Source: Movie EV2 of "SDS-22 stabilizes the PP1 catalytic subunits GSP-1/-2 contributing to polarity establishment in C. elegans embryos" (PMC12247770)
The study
The authors use RNAi, CRISPR point mutants and live imaging in early C. elegans embryos to ask whether SDS-22, a conserved interactor of PP1 phosphatases (catalytic subunits GSP-1 and GSP-2), plays a part in anterior-posterior polarity.

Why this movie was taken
It compares a control embryo with one carrying a single amino-acid change in SDS-22 (glutamate 153 to alanine, at a conserved residue reported to bind PP1 in the human protein). Two panels side by side: A, gfp::par-2 (control); B, gfp::par-2; sds-22(E153A). Green is GFP::PAR-2, a ring finger polarity protein that can be cytoplasmic or at the cortex. Midplane fluorescence images of live embryos, starting at an early one-cell stage, one frame every 10 s, 60x objective, 20-22 °C. Anterior is left, posterior right. No clock or scale bar is seen in the frames supplied; movie frames may be repeated.

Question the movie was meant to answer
Where is GFP::PAR-2 over time in each embryo, and does its distribution differ between the two genotypes?

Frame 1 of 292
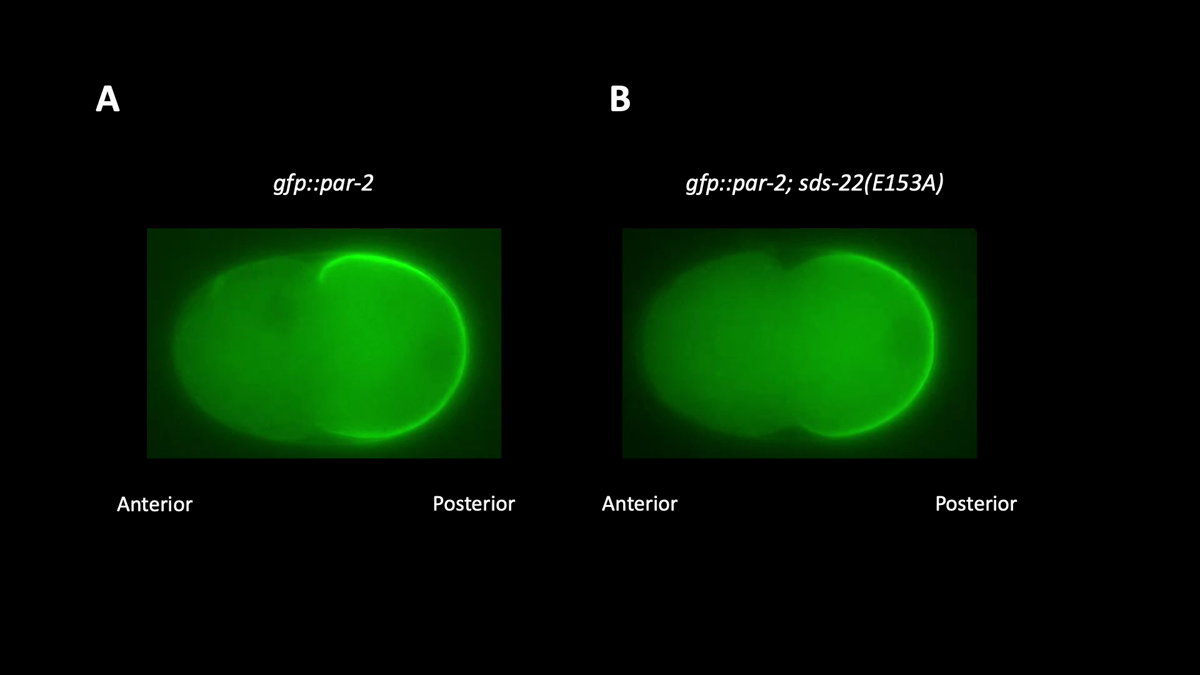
These are two one-cell *C. elegans* embryos establishing their anterior-posterior axis. Normally, a cue from the sperm centrosome drives actomyosin flow toward the anterior, carrying anterior PAR proteins with it, while PAR-2 loads onto the posterior membrane. The anterior kinase PKC-3 phosphorylates PAR-2 and keeps it off the cortex. PP1 (GSP-1/GSP-2) is a likely counterforce, removing those phosphates so PAR-2 can bind. The E153A change asks whether SDS-22, through its contact with PP1, influences this balance.

Both zygotes have already broken symmetry: GFP::PAR-2 lines the posterior cortex and is nearly absent from the anterior cortex, with a diffuse cytoplasmic pool throughout. Each is constricted near mid-length, probably by the pseudocleavage furrow, a transient product of anterior actomyosin contraction. A faint dark patch near each posterior pole is probably the sperm pronucleus excluding PAR-2. The control has a second patch just anterior to its furrow, probably the maternal pronucleus already migrating, so the pronuclei have not yet met.

In the control, PAR-2 covers about half the outline and is strongest along the flank leading into the deep fold. The mutant's line is as bright at the pole but fades along both flanks before the furrow, covering about two fifths. Reduced loading could explain this, but so could slight differences in stage, focus or expression.

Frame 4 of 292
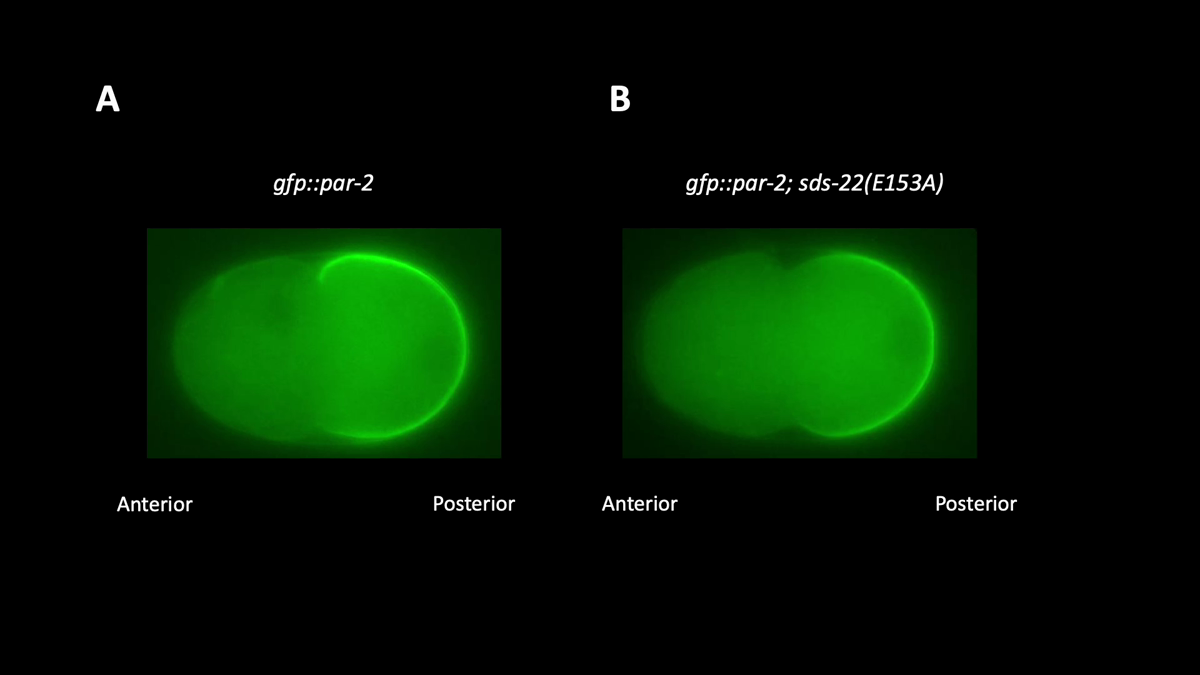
Neither zygote visibly changes over this interval. In both, GFP::PAR-2 keeps the same posterior domain with the same anterior limit, the furrow stays at the same depth, and the dark patch near the posterior pole, probably the sperm pronucleus, has not moved. The mutant's signal remains weaker than the control's along the flanks, though not at the pole, with no sign of gain or loss.

This stillness says little about how stable the domains are. Movie frames may be repeated, so these could be copies of a single 10 s time point. Even if some real time has passed, a steady domain would not mean static protein: in other work on this zygote, PAR-2 exchanges continually between membrane and cytoplasm (PMC3785961), so a constant profile reflects balanced binding and release. Whether the mutant is merely slower to load PAR-2 along its flanks or settles at a smaller domain needs later frames.

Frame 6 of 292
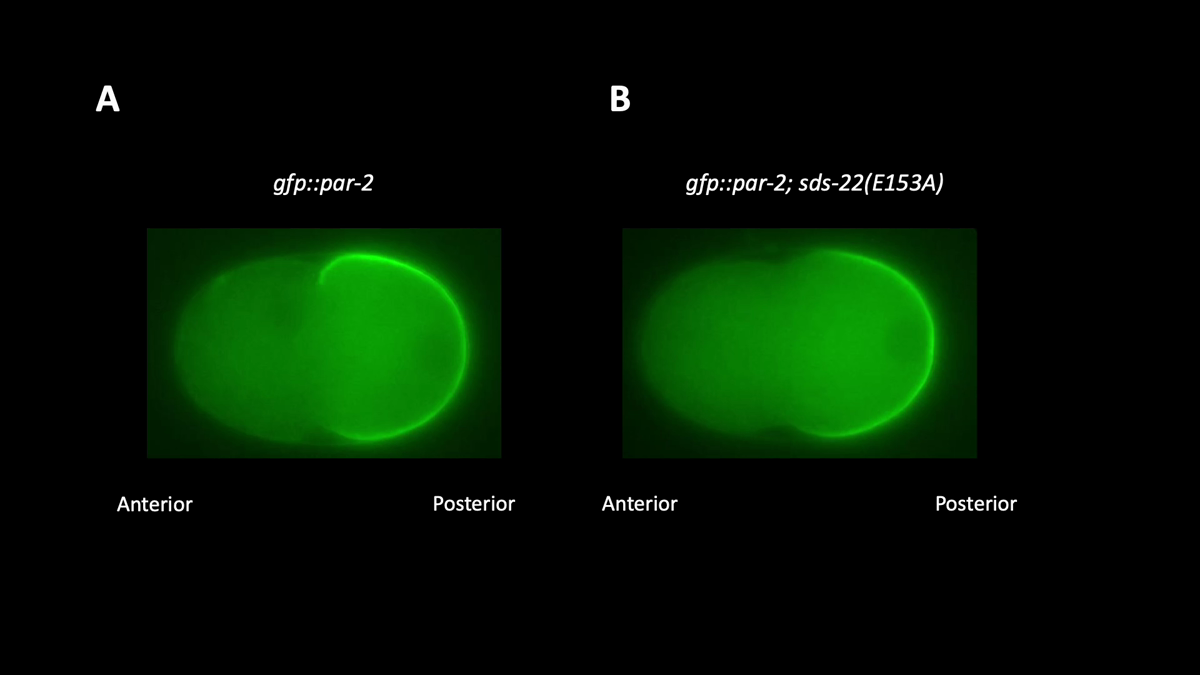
The two zygotes are contracting differently around the middle: the mutant's furrow relaxes, mainly on the flank where its notch was sharpest, while the control's deep one-sided fold draws in slightly further. Real time has therefore passed. A furrow that retreats without dividing the cell supports the pseudocleavage reading.

The pronuclei give a better idea of stage than the furrow. The control's maternal pronucleus, a dark patch excluding PAR-2, already lies just anterior to the fold, whereas none can yet be made out in the mutant's anterior half. Migration is therefore probably more advanced in the control, unless the mutant's maternal pronucleus is simply out of focus.

GFP::PAR-2 does not spread into the anterior as the mutant furrow relaxes; its domain still fades out before the waist. This suggests that the boundary does not depend on a deep fold, and PKC-3 probably still excludes PAR-2 anteriorly. The mutant's polar cortex is as bright as the control's, so the difference between them lies along the flanks.

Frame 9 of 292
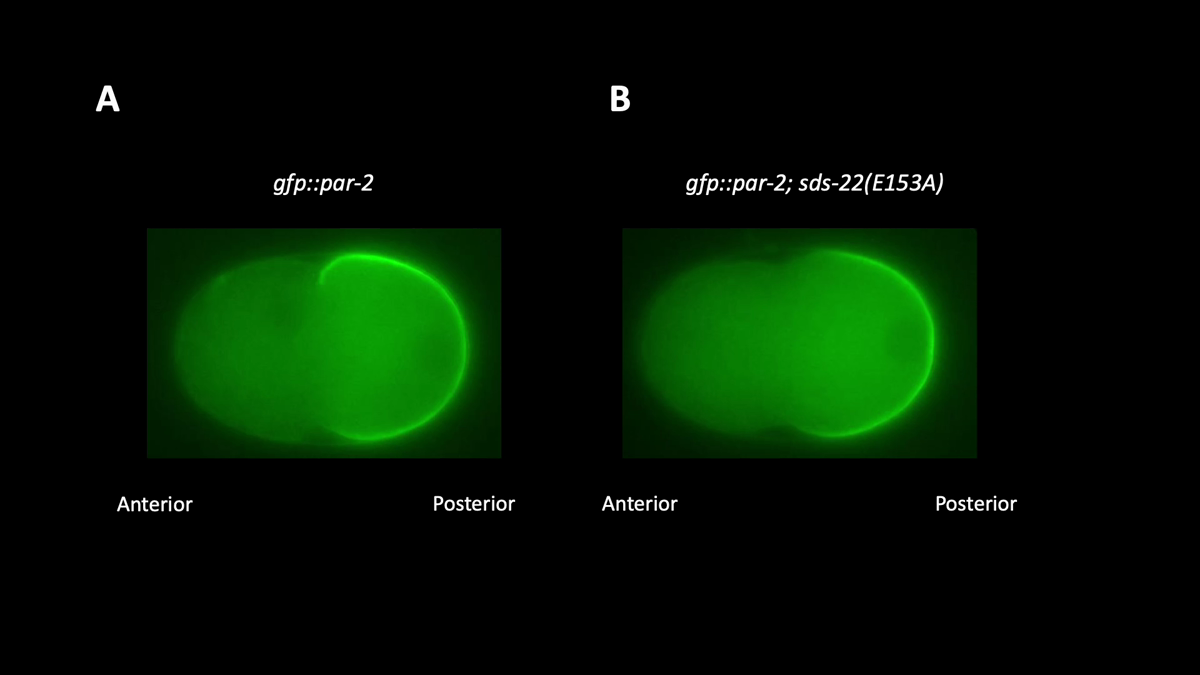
Neither zygote visibly changes over this interval. The mutant's pseudocleavage furrow stays at the shallower depth it had just reached, the control keeps its one-sided fold, and GFP::PAR-2 holds the same posterior domain and anterior limit in both. A single step in furrow shape followed by complete stillness is most easily explained by one 10 s time point shown over several movie frames, so this is probably not a real pause in relaxation.

One standing feature bears on comparing the genotypes: in both zygotes, the interior of the posterior half glows more than the anterior half. Some of this may be out-of-focus light from PAR-2 on the cortex above and below the midplane, so it does not by itself show that cytoplasmic PAR-2 is enriched posteriorly. The sharp line at the cell edge remains the better readout of membrane loading; in the mutant it is weaker along the flanks but not at the pole.

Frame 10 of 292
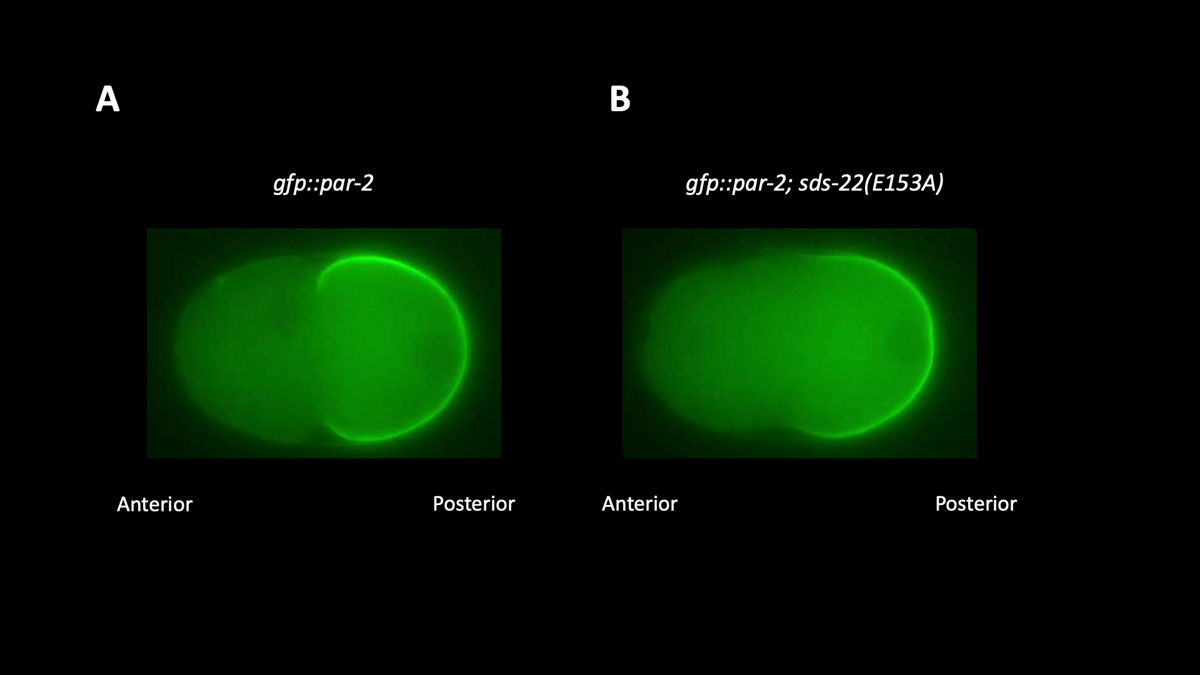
The two zygotes are moving through pseudocleavage in opposite directions at this moment. The control's furrow is still drawing in: the deep fold extends slightly further, and the opposite side, barely indented before, now bends inward with a sharper GFP::PAR-2 edge. The mutant's furrow keeps relaxing, with its waist nearly smooth on one side and slightly shallower on the other. Actomyosin tension around the middle is therefore probably still rising or near its peak in the control and lower in the mutant. This need not mean that the mutant is older: a faint dark patch, probably its maternal pronucleus, is only now emerging near the anterior pole, far behind the control's, which is already at the furrow. Weaker or less steady contractility in the mutant could look the same.

GFP::PAR-2 keeps roughly the same anterior limit in each embryo, so neither ingression nor relaxation visibly shifts the boundary. The mutant's cortex is at least as bright as the control's at the pole but dimmer along the flanks, so its deficit is one of extent rather than of binding everywhere.

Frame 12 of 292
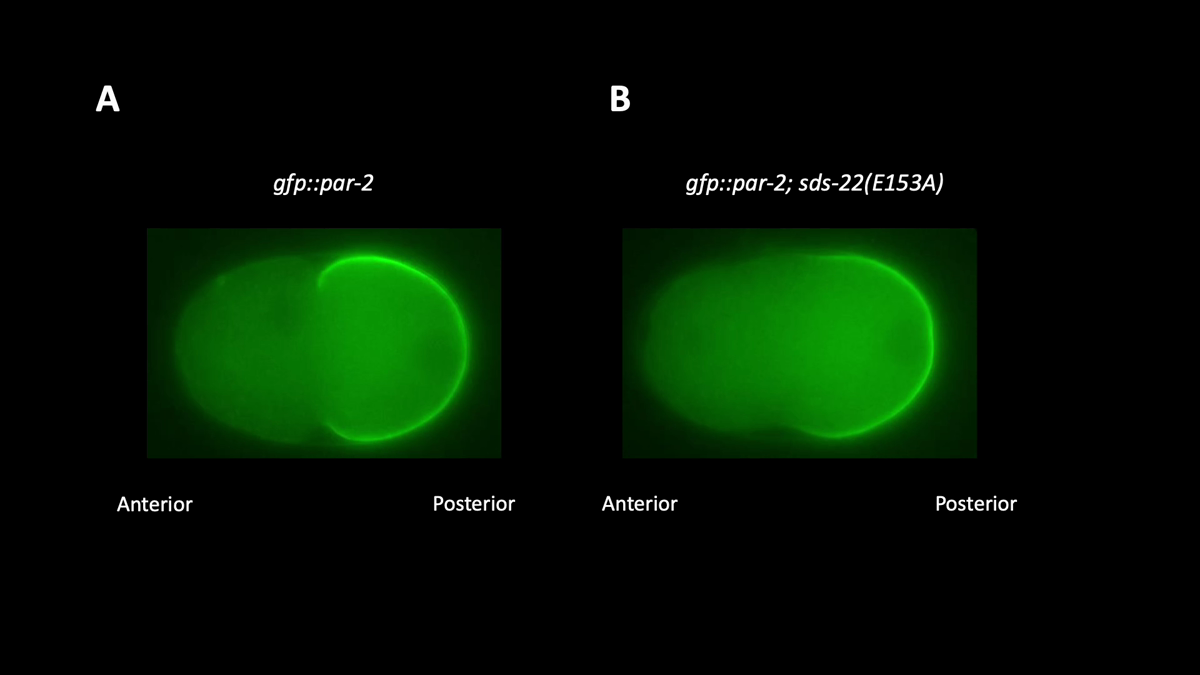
Neither zygote visibly changes over this interval. The control's pseudocleavage furrow stays at the depth it had just reached, the mutant's waist stays nearly smooth, and GFP::PAR-2 keeps the same cortical extent and brightness in each. The dark patches taken as pronuclei have not moved either: one lies near each posterior pole, one sits just anterior to the control's furrow, and a very faint one lies near the mutant's anterior pole.

The embryos have so far changed in discrete steps separated by stillness, so these frames are probably repeats of one 10 s time point. The hold therefore says nothing about whether the control's furrow has stopped ingressing or whether the mutant's cortical PAR-2 has reached a steady level. It also means the opposite furrow movements noted earlier rest on very few real time points. Pronuclear migration and meeting should stage the two embryos more reliably.

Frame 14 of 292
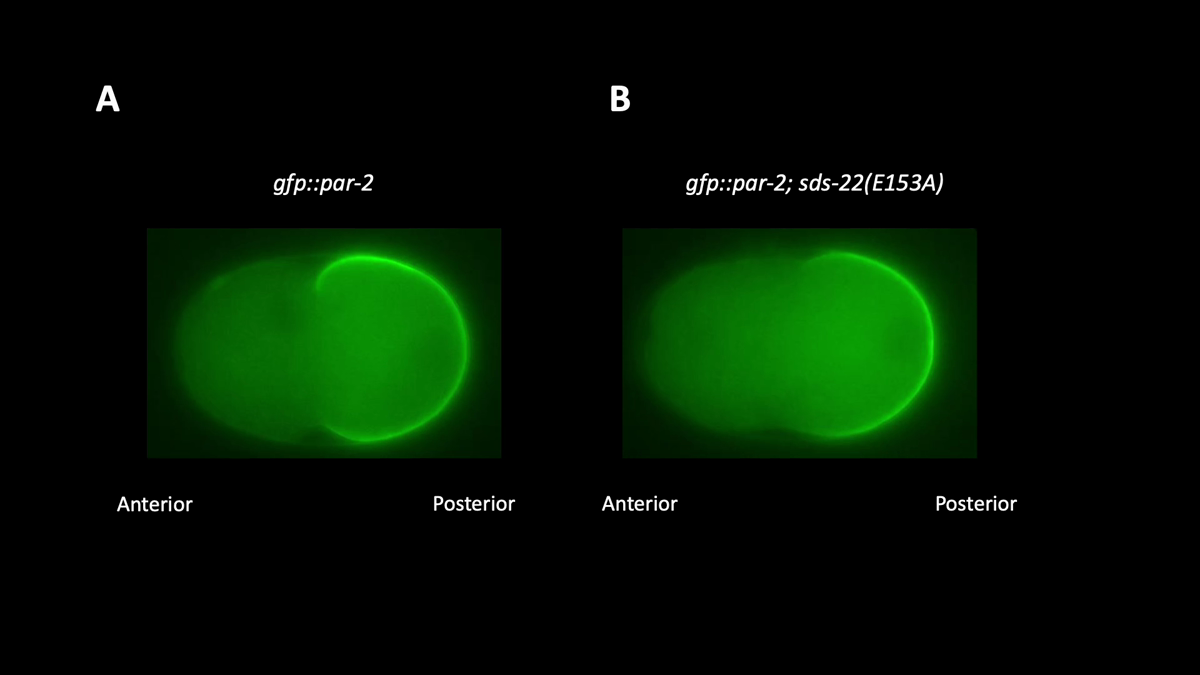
The mutant zygote's cortex is contracting again on one side: the flank that had almost smoothed out now carries a small notch, while the opposite indentation becomes shallower. Its furrowing therefore shifts from side to side rather than relaxing steadily. Uneven local actomyosin contraction probably explains this.

The control keeps its deep fold, whose PAR-2-lined tip stays well inside the cell edge. A gap separates the anterior cell surface next to the fold from the eggshell, which fits continued tension around the middle.

In both embryos GFP::PAR-2 still stops at or before the furrow. The mutant's line stays weak along the flank that carries the new notch, whereas its polar cortex is brighter than the control's, so PAR-2 is concentrated toward the pole. The mutant's maternal pronucleus is still only a faint patch near the anterior pole, and neither sperm pronucleus has clearly left the posterior, so pronuclear meeting is some way off in both.

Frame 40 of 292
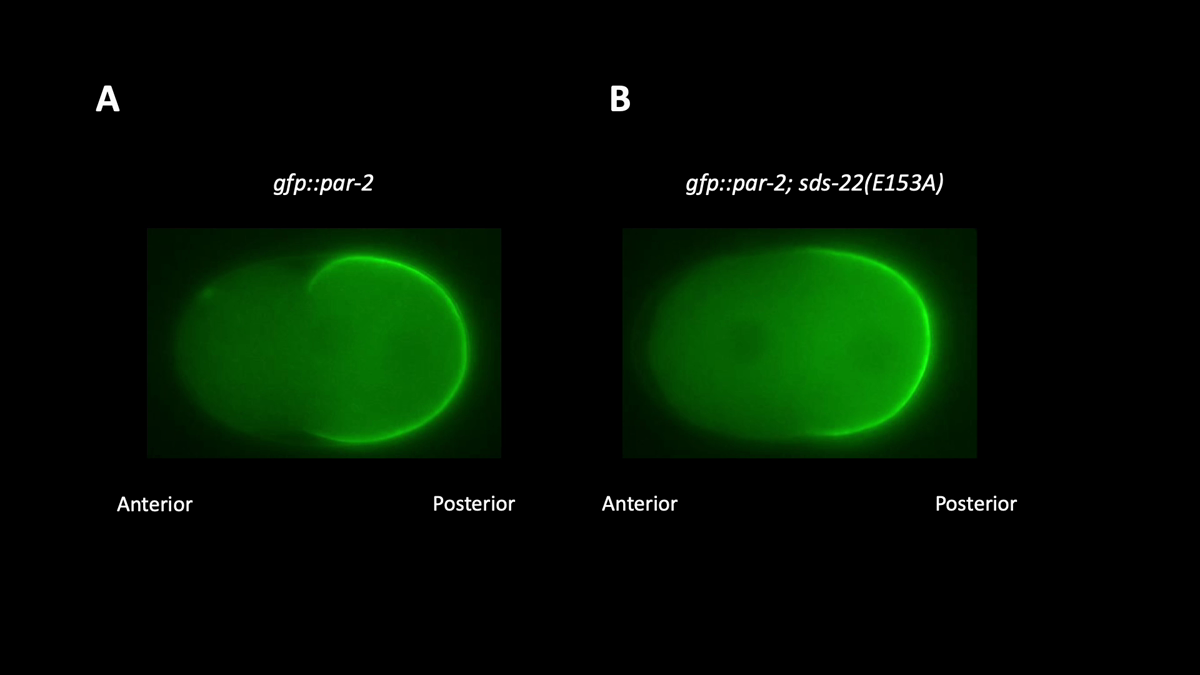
Both zygotes are passing from pseudocleavage into pronuclear migration. The mutant's waist notches briefly again and then smooths out, while the control's opposite indentation flattens and its one-sided fold begins to open, so contractility around the middle is probably falling in both.

In the mutant, the maternal pronucleus becomes distinct and moves from near the anterior pole to about one third of the embryo's length, while the sperm pronucleus leaves the posterior pole. In the control, the maternal pronucleus passes the furrow and nears its partner; the gap between the two is about two thirds of the mutant's, so by pronuclear position the control is slightly ahead. In other work, dynein and microtubules from the sperm centrosomes drive this approach.

GFP::PAR-2 stays posterior in both, and in the mutant it does so without a furrow, so the fold is not needed to hold the domain. The domains differ in profile: the control's covers about half the outline, the mutant's about two fifths, fading gradually along both flanks. The mutant's polar cortex is now clearly brighter than the control's. This argues against a general failure to load PAR-2, though a smaller or softer-edged domain remains possible.

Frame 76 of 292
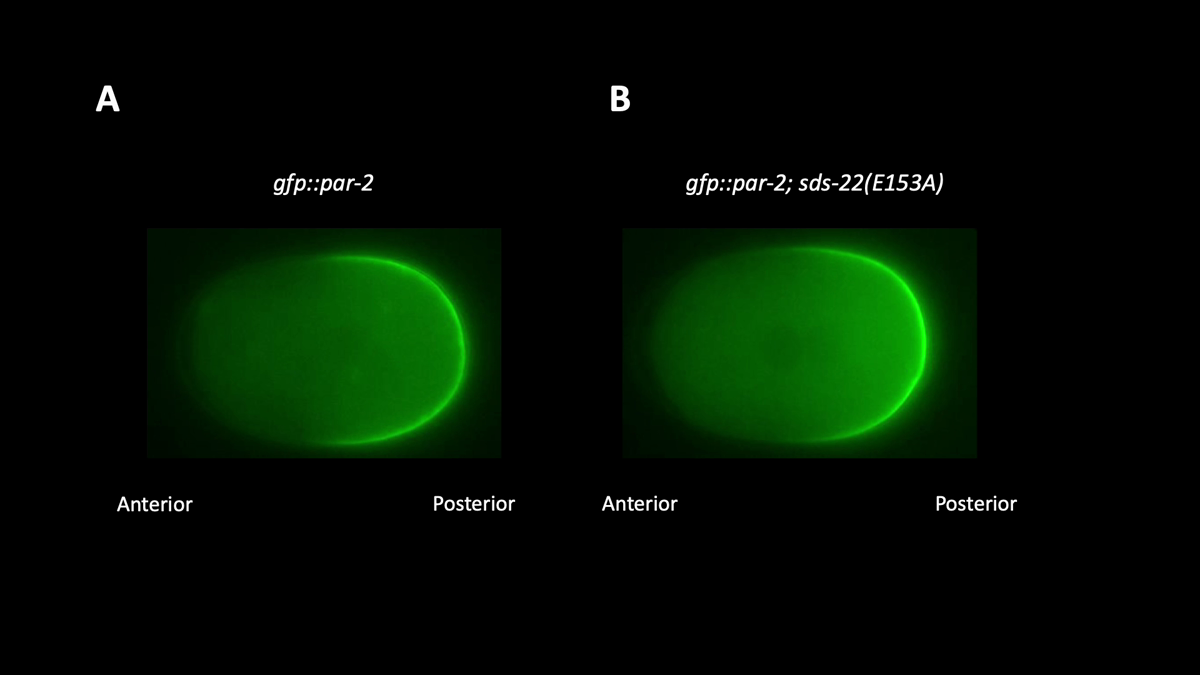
Both zygotes bring their pronuclei together as cortical contractility subsides. In each, the two dark patches approach until they lie side by side a little over two minutes into the movie, then remain as a close pair that begins to move anteriorly. The control, which started closer, loses its lead. The pair meets around mid-length in the mutant and somewhat more posteriorly in the control. In other work, centring of the joined pronuclei depends on microtubule pulling forces.

The control's deep one-sided fold opens over about half a minute and is gone well before the end of the interval, confirming pseudocleavage rather than division.

GFP::PAR-2 stays posterior in both. As the control's fold opens, its PAR-2-lined cortex unfolds into the smooth cell edge and the domain shortens from about half to just over two fifths of the outline, so the boundary survives loss of the furrow here too. This fits continued exclusion by PKC-3 anteriorly and cortical binding posteriorly. The mutant's domain stays slightly shorter, just under two fifths, but about a third brighter at the pole. E153A therefore does not prevent loading; display scaling and expression limit the comparison of brightness.

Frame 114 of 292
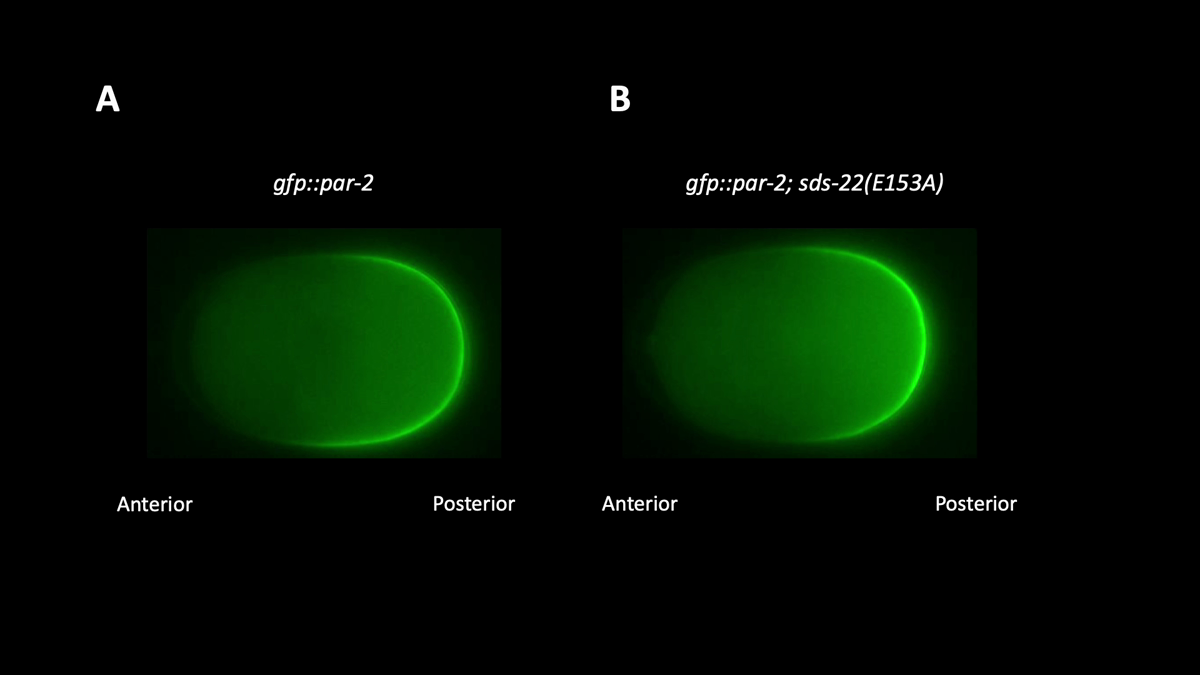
The mutant zygote completes pronuclear centring and probably enters mitosis. Its dark patch, presumably the joined pronuclei, moves from near mid-embryo to about a third of the length from the anterior pole, then fades quickly late in the interval and is gone. The loss of this contrast fits nuclear envelope permeabilization, which would let cytoplasmic GFP::PAR-2 enter the nuclear space, although a shift out of the focal plane could look the same. No spindle is visible here, so the mitotic stage is inferred.

The control's paired pronuclei also reach mid-embryo, lying obliquely to the long axis, and remain faintly dark at the end, so the mutant now seems slightly ahead.

GFP::PAR-2 keeps a posterior domain in both zygotes through this transition, but with different shapes. The control's line is fairly even and covers just over two fifths of the outline; the mutant's is brightest at the pole, partly saturating the display, and falls off along the flanks to cover about 36%. E153A therefore leaves the domain in place with no loss at the pole, while its extent is somewhat smaller in this embryo.

